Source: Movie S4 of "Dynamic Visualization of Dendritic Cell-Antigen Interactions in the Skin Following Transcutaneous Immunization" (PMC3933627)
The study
The authors apply a peptide vaccine to the skin of living, anaesthetised mice, in water or in lipid particles (cubosomes), with or without microneedle pretreatment, and use two-photon microscopy to follow the vaccine and the skin's antigen presenting cells.

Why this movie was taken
It looks at dermal dendritic cells and vaccine near the epidermis-dermis border. The mouse expresses EYFP in CD11c+ cells (green). Red is the fluorescent peptide TMR-SIINFEKL, loaded in cubosomes; blue is collagen (second harmonic signal). Yellow is green-red overlap; the paper notes that red can leak into green and that hair follicles autofluoresce. Single panel, 3D side view: brackets label epidermis (top) and dermis (bottom), with a dotted line between; a white oval marks a region of interest. Microneedle use is not stated for this movie. Scale bar 20 µm. The clock prints 00:00:40 to 00:05:50, but the methods give one stack every 5 min, with imaging starting 30-40 min after application, so its units are uncertain.

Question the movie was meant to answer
How do green cells near the epidermis-dermis border behave relative to the red vaccine over time?

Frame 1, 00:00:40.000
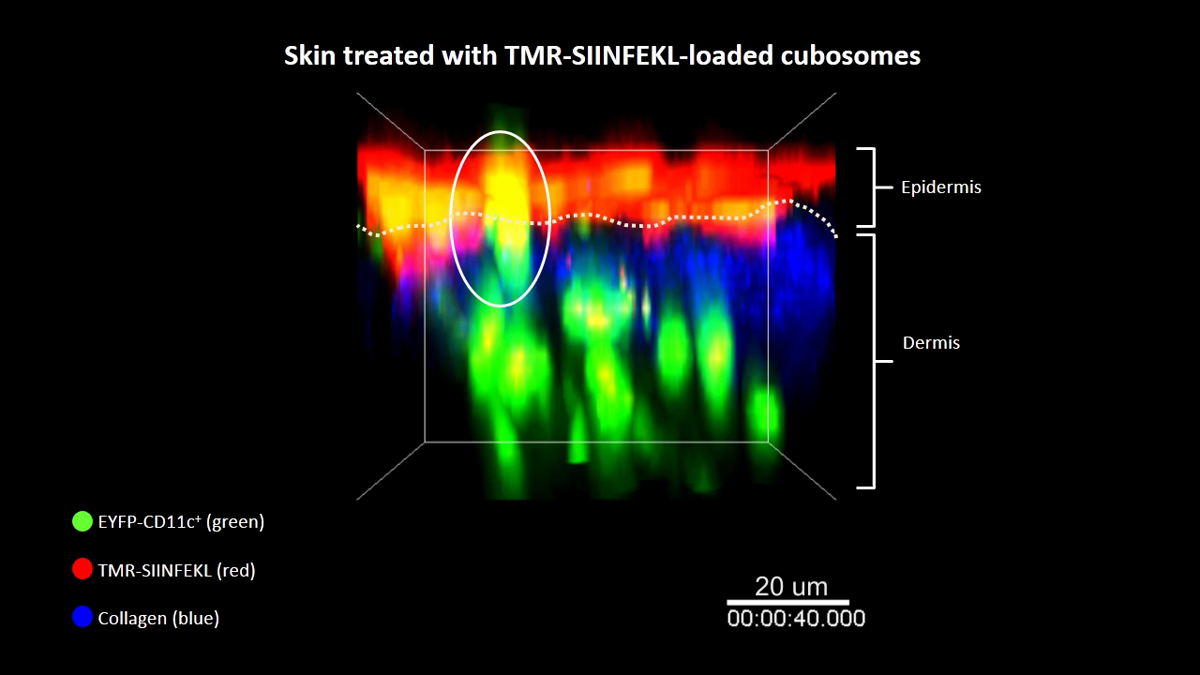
The skin here is acting as both barrier and immune sentinel. Keratinocyte layers restrict what enters from the surface, while CD11c+ antigen presenting cells, mainly Langerhans cells in the epidermis and dendritic cells in the collagen-rich dermis, sample what gets through. In other work, such cells take up antigen, mature and carry it to draining lymph nodes. SIINFEKL is a minimal ovalbumin epitope that MHC class I (H-2Kb) displays to CD8+ T cells. The cubosomes are meant to help it cross the outer lipid barrier, and the movie asks whether dermal cells reach it near the border.

At this point most of the peptide is held in the epidermis, where TMR forms a nearly continuous band that fades sharply at the dermal collagen. Many EYFP+ cells, probably dermal dendritic cells, lie below it. Several have TMR overlap at their centres, and small TMR-positive specks sit beside one, so some peptide may already have been taken up, although channel bleed-through could contribute. In the marked region, EYFP and TMR overlap strongly across the border. This could be a dendritic cell reaching into the peptide, a Langerhans cell, or follicle autofluorescence; axial blur stretches shapes vertically, so one frame cannot establish reaching or contact.

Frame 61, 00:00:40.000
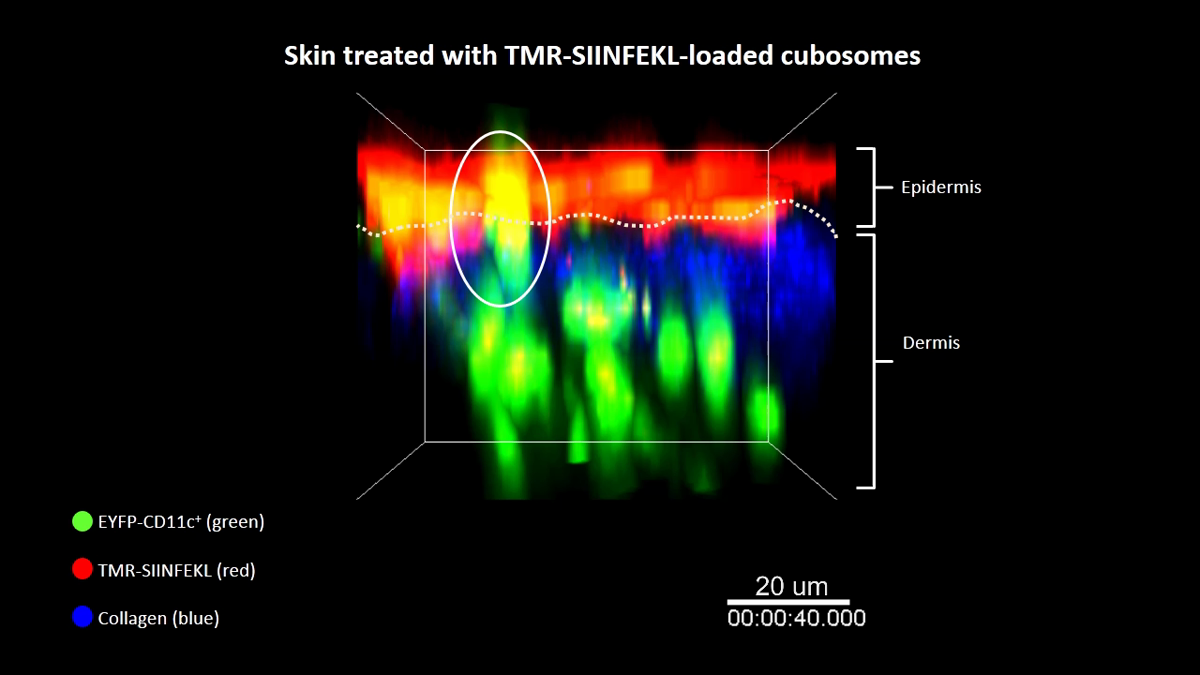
The skin shows no new behaviour here, because the clock still reads 00:00:40 and this is the same time point shown again. The EYFP+ cells keep the same positions and outlines, the TMR-peptide stays concentrated in the epidermis above the collagen, and the overlap in the marked region is unchanged. This stillness therefore does not show that the dermal cells are sessile or that the peptide has stopped spreading.

The next distinct time point can begin to separate the explanations already raised. A dendritic cell sampling the epidermis would probably change shape, or extend and withdraw across the border, whereas follicle autofluorescence should stay fixed relative to the collagen. A stationary Langerhans cell could also stay put, so lack of movement alone would not rule out a living cell.

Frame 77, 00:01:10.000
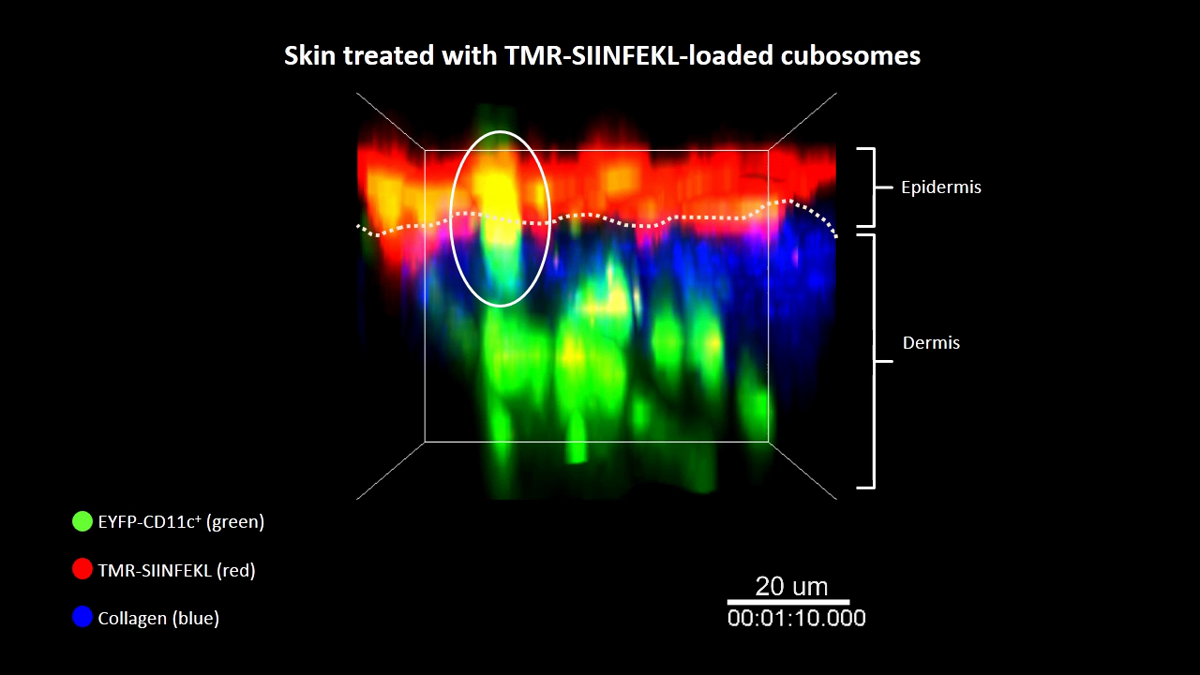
A dermal EYFP+ cell just below the border is remodelling its body around nearby peptide, the first clear sign here of an active dendritic cell. It starts broad, with TMR-positive specks along one flank. Its far side then draws in and its body gathers around the nearest specks, mostly between clock 00:50 and 01:00, leaving a compact wedge that points toward the epidermis and has much stronger TMR overlap. Actin-driven contraction and engulfment would probably explain this, but the projection cannot separate uptake from close overlap. One outer speck remains apart, and the EYFP+ cell beneath broadens.

The other dermal cells mostly keep their arrangement, and their small common shift looks like tissue drift. The marked structure shares that drift and still spans the border. Its lower end now looks more distinct from the dermal cells below, but it has not clearly extended or withdrawn, so its identity stays open. Most peptide is still held in the epidermis.

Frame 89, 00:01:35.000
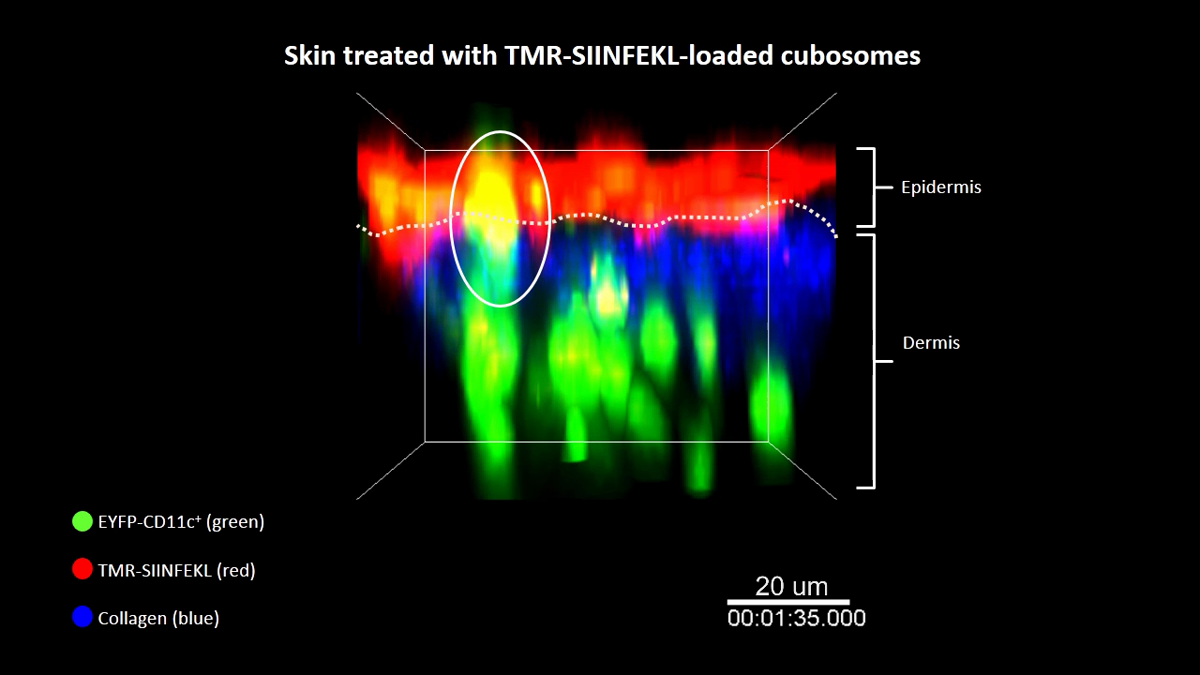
The dermal EYFP+ cells are reorganising one after another, as mobile antigen presenting cells would. The cell beneath the marked structure draws in its sideways arm between clock 01:20 and 01:25 and becomes a tall column reaching up to that structure, closing the gap noted earlier in this projection. In the same step, the outlying deep cell rounds up and brightens, and another EYFP+ body becomes distinct at depth, either arriving or coming into better view.

The wedge-shaped cell then narrows by 01:35, and the once-separate outer speck now lies against its flank. This fits continued gathering of peptide, but both specks are drifting sideways with the upper dermis, so contact does not prove active gathering or internalisation.

The tissue image renews only about once per 7-8 clock units, although the clock ticks every 5, so a clock step is not one stack and speeds are uncertain. Either way, changes over minutes suit actin-driven crawling and reshaping. The marked structure's lower part leans and broadens slightly, which modestly favours a cell over a rigid follicle, though the neighbour beneath could contribute. The epidermis still holds most peptide, so no bulk release is evident.

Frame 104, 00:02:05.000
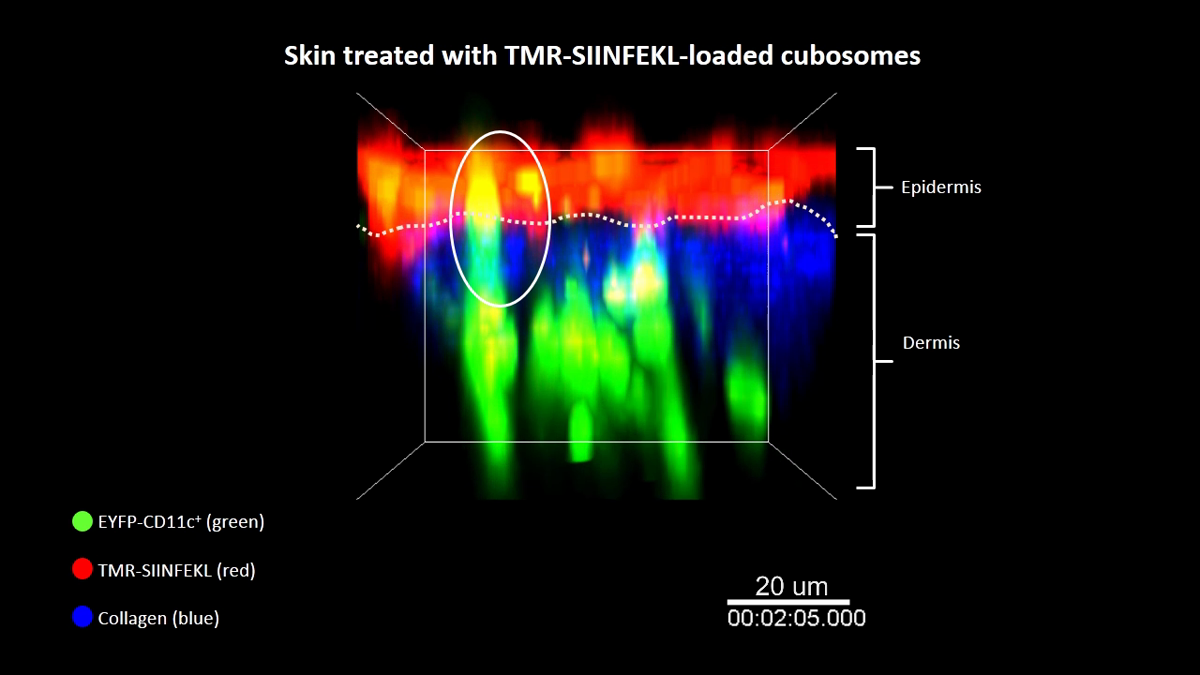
The wedge-shaped dermal EYFP+ cell is now migrating and sending part of its body up toward the epidermis. From about clock 01:40 it broadens away from the speck on its trailing side, the one its upper body had gathered around. By 02:00 it peaks beneath a peptide patch at the border, and by 02:05 it resolves into a small rear lobe and a taller front that meets the patch in this projection, while the trailing speck stays level. Protrusion followed by rear contraction would probably do this, though two overlapping cells separating would look similar. The speck left behind argues against uptake of that one, so the cell's earlier closeness to it was not secure evidence of gathering. The outer speck on the opposite flank is now covered by the cell, so its fate cannot be read.

Nearby, a slender EYFP+ cell fades from its place, a deep body lengthens toward the advancing cell, and the outlying cell shifts inward, so motility is widespread.

The marked structure narrows in its epidermal part, mostly after 01:50, while still crossing the border. This further favours a living cell over a rigid follicle. An overlap spot beside it enlarges, possibly another antigen presenting cell, but bleed-through could contribute.

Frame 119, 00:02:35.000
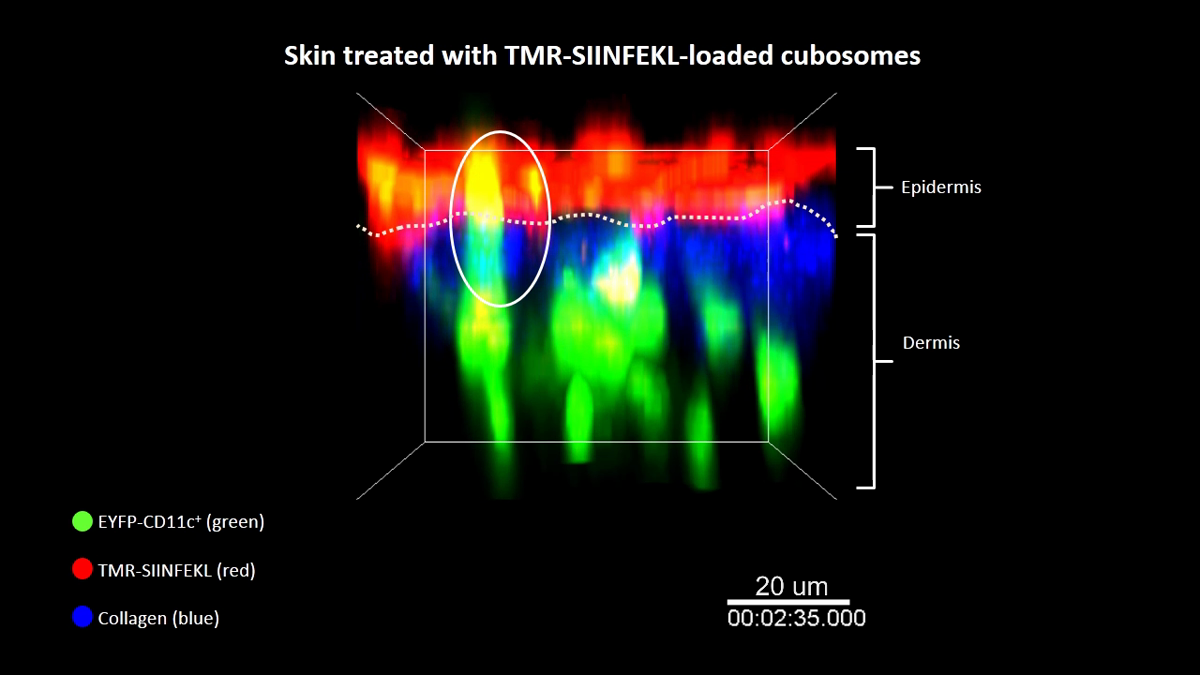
The marked structure now behaves like a dendritic cell probing the epidermis. Its EYFP overlap above the border thins, is almost lost by clock 02:20, stays low at 02:25, then returns broader and brighter by 02:35, while its dermal part persists throughout. A process that withdraws and re-extends would probably do this, perhaps gaining access to the peptide held there. A rigid, steadily autofluorescent follicle now fits poorly, but a separate epidermal cell moving through the stack remains possible, and axial blur hides any process joining the two parts.

The wedge-shaped cell's two lobes come back together by 02:20, and its front then retreats from the border patch. Its earlier rise therefore looks more like probing than sustained migration, unless two cells have simply overlapped again. The peptide speck stays put, so these cells are moving relative to the matrix.

Deeper, an EYFP+ cell separates into an isolated spindle, the slender cell reappears and broadens, and the outlying cell reverses outward by about 5 µm. The epidermis still holds most peptide.

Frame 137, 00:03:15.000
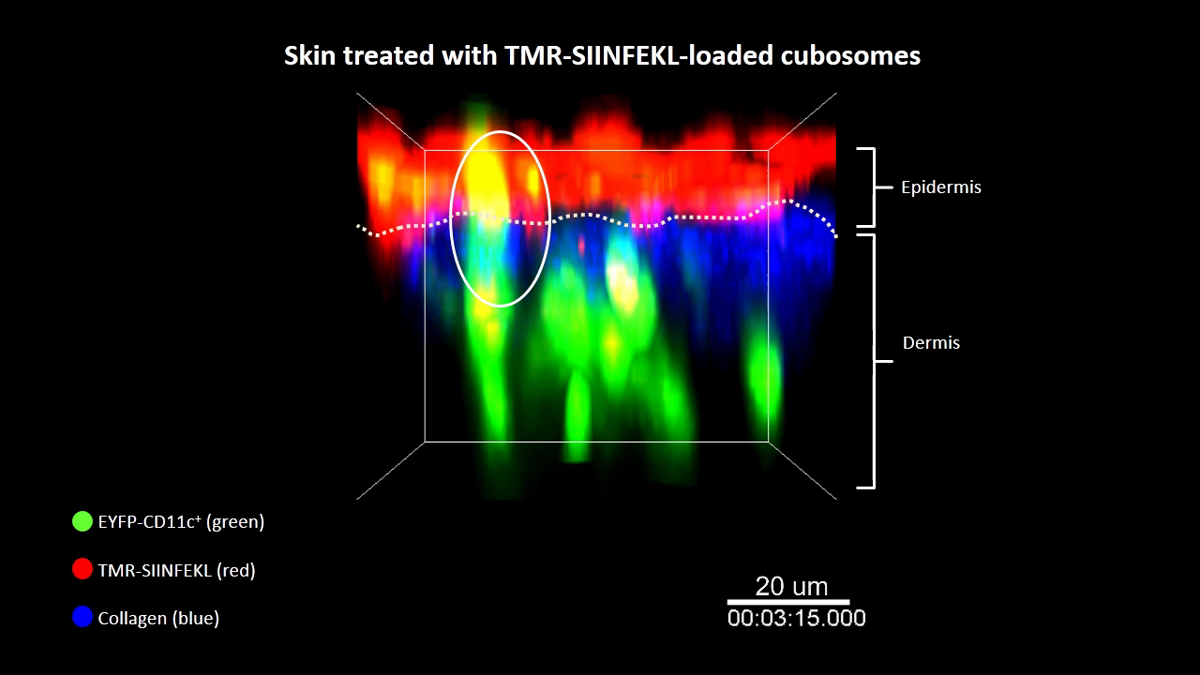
The marked structure has re-established a sustained reach into the epidermis rather than making another brief probe. Its epidermal part broadens and its TMR overlap stays strong at every step, while the dermal cell below draws into a narrower, tapering column. An extended dendritic process would do this, but so would an epidermal cell settling above a dermal one. Signal past the top of the peptide layer, where no dendrite should reach, also returns after dimming since the start, so axial blur or hair autofluorescence probably contributes to this upper part.

In the central group, a small EYFP+ bud appears below the stationary peptide speck by 02:45 and persists. By 03:10-03:15 a broad body occupies that place, suggesting protrusion followed by the cell body. The speck remains separate, so there is still no uptake. The overlap-rich cell narrows and stands apart from this body. From about 02:50 a narrow bright sliver shows at its edge, about 5 µm from the inner speck, just where the drifting outer speck should now be. The outer speck was therefore probably only hidden by the cell, not taken up.

The isolated deep spindle joins its neighbour, then is lost as a separate body by 02:55, so it may have been that cell's process. The slender cell thins and fades again, probably leaving the imaged volume, and the outlying cell moves back inward.

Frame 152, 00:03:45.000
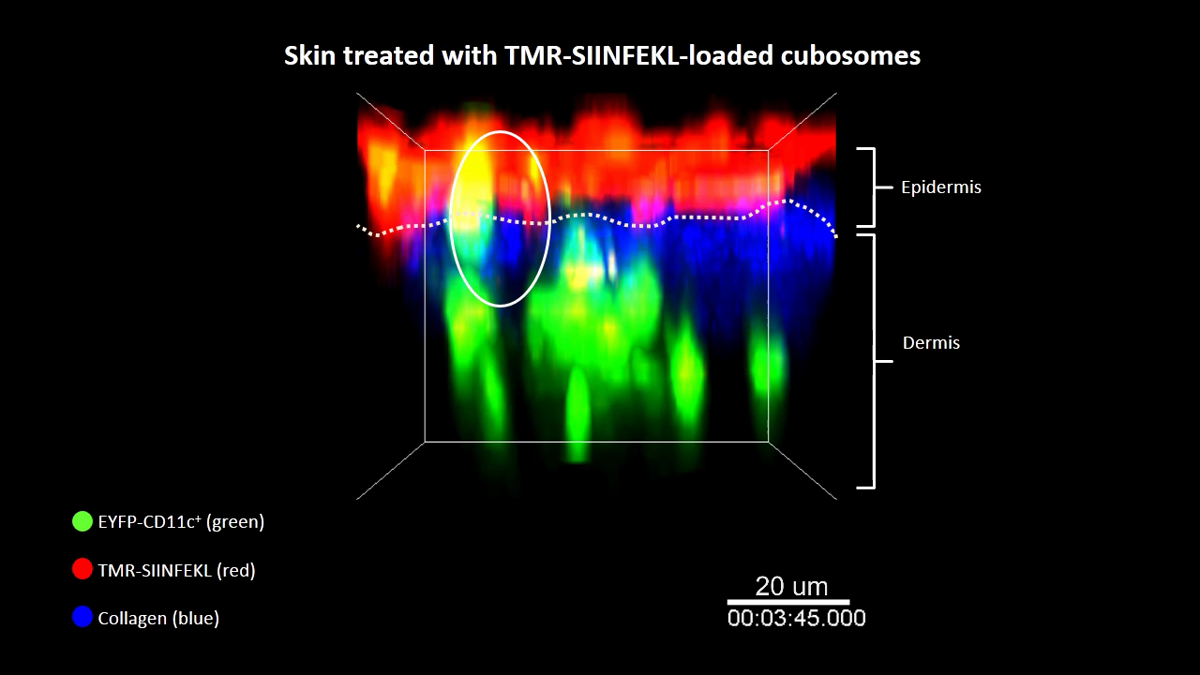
The overlap-rich dermal EYFP+ cell is now migrating sideways, and it brings its TMR signal with it. It advances about 7 µm beneath the border from 03:20 onward, leaving a neighbouring EYFP+ body behind as a separate lobe. Because the overlap travels with the cell while the peptide patches at the border stay put, the peptide is probably inside or attached to it. A spectral leak would travel too, but the neighbour, equally bright in EYFP, carries far less TMR. By 03:40 the cell reaches the long-stationary inner speck, which now overlaps its tip. This renews a closeness last seen before 01:40 and is not proof of engulfment. By 03:45 the cell uncovers the bright sliver behind it. It still lies about 5 µm from the inner speck, so it is probably the original outer speck, passed over without being carried away.

The marked structure still spans the border, but its middle shifts away from the central group and its epidermal overlap weakens by 03:45. The cap above stays fixed, so it may be a separate, possibly autofluorescent, source. Below, the column broadens and resolves into two bodies, so it was probably two cells overlapping.

Deeper, a diffuse oblique EYFP+ cell contracts into a compact spindle by 03:30.

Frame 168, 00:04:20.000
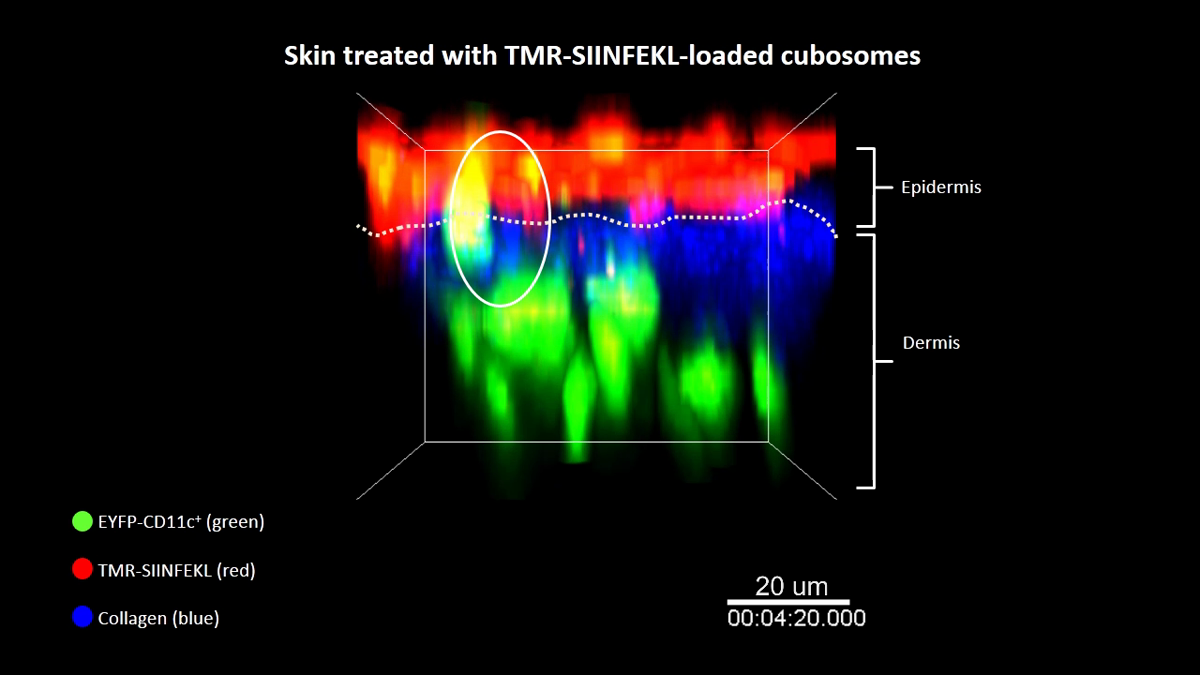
The overlap-rich dermal EYFP+ cell reverses, so its earlier sideways advance now looks like local patrolling rather than directed migration. It first compacts beneath the peptide speck by 03:55, then abruptly spreads back the way it came around 04:10. By 04:20 only a paler overlap remains, about 7 µm back on top of the neighbouring body. The speck stays behind without EYFP, so the contact probably ended without engulfment. The bright sliver has not moved either, as expected of fixed material. The cell's TMR moves with it at first, then its strong part shrinks by almost 80% between 04:10 and 04:20. Peptide spreading through a flattened cell could do this, but so could the cell leaving the imaged volume, so its identity within the merged body is no longer secure.

The broad central body also splits: one part shifts about 7 µm to beneath the marked structure, opening a gap, so it was probably at least two cells. The column there thins, while the marked structure keeps spanning the border, suggesting it does not depend on that column. Deeper, a spindle-shaped cell rounds up and moves outward. Most peptide remains epidermal.

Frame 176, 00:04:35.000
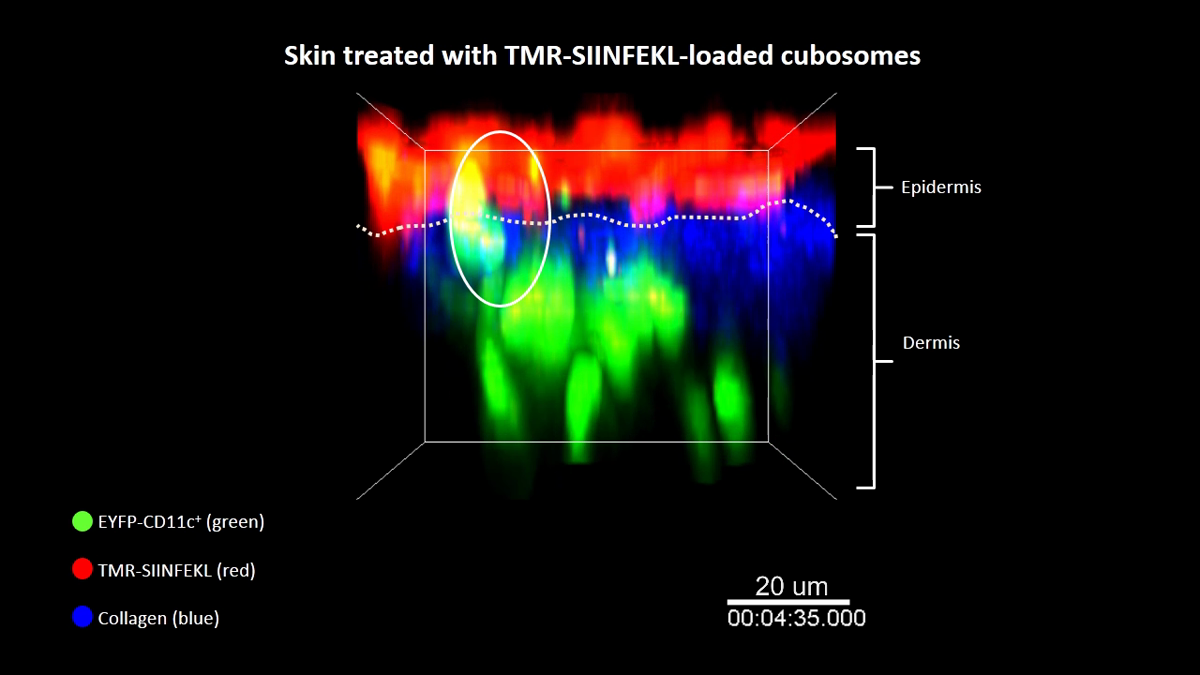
The dermal EYFP+ body that the overlap-rich cell rejoined now extends farther from the marked structure. Its leading side advances about 5 µm by 04:35, and its brightest TMR overlap moves with that edge while the peptide speck and bright sliver stay put. That overlap is now only moderate, like that of other EYFP+ cells earlier, so the moving edge could belong to either of the two merged cells. Signal carried by a cell fits internalised or attached peptide, though a spectral leak would travel too.

Several neighbours shift the same way by different amounts. The broad central body narrows and grows taller, and the rounded deep cell elongates as it moves about 3-4 µm. The outlying cell nearly disappears, probably leaving the imaged volume. Fixed landmarks higher up argue against whole-tissue drift, but shear of deeper dermis could add to crawling.

The marked structure's dermal end shifts toward the central cells as the column below dims, while its epidermal part narrows but still crosses the border. Its cap dims slightly, as do some overlap patches elsewhere in the epidermis, so detection may have changed.

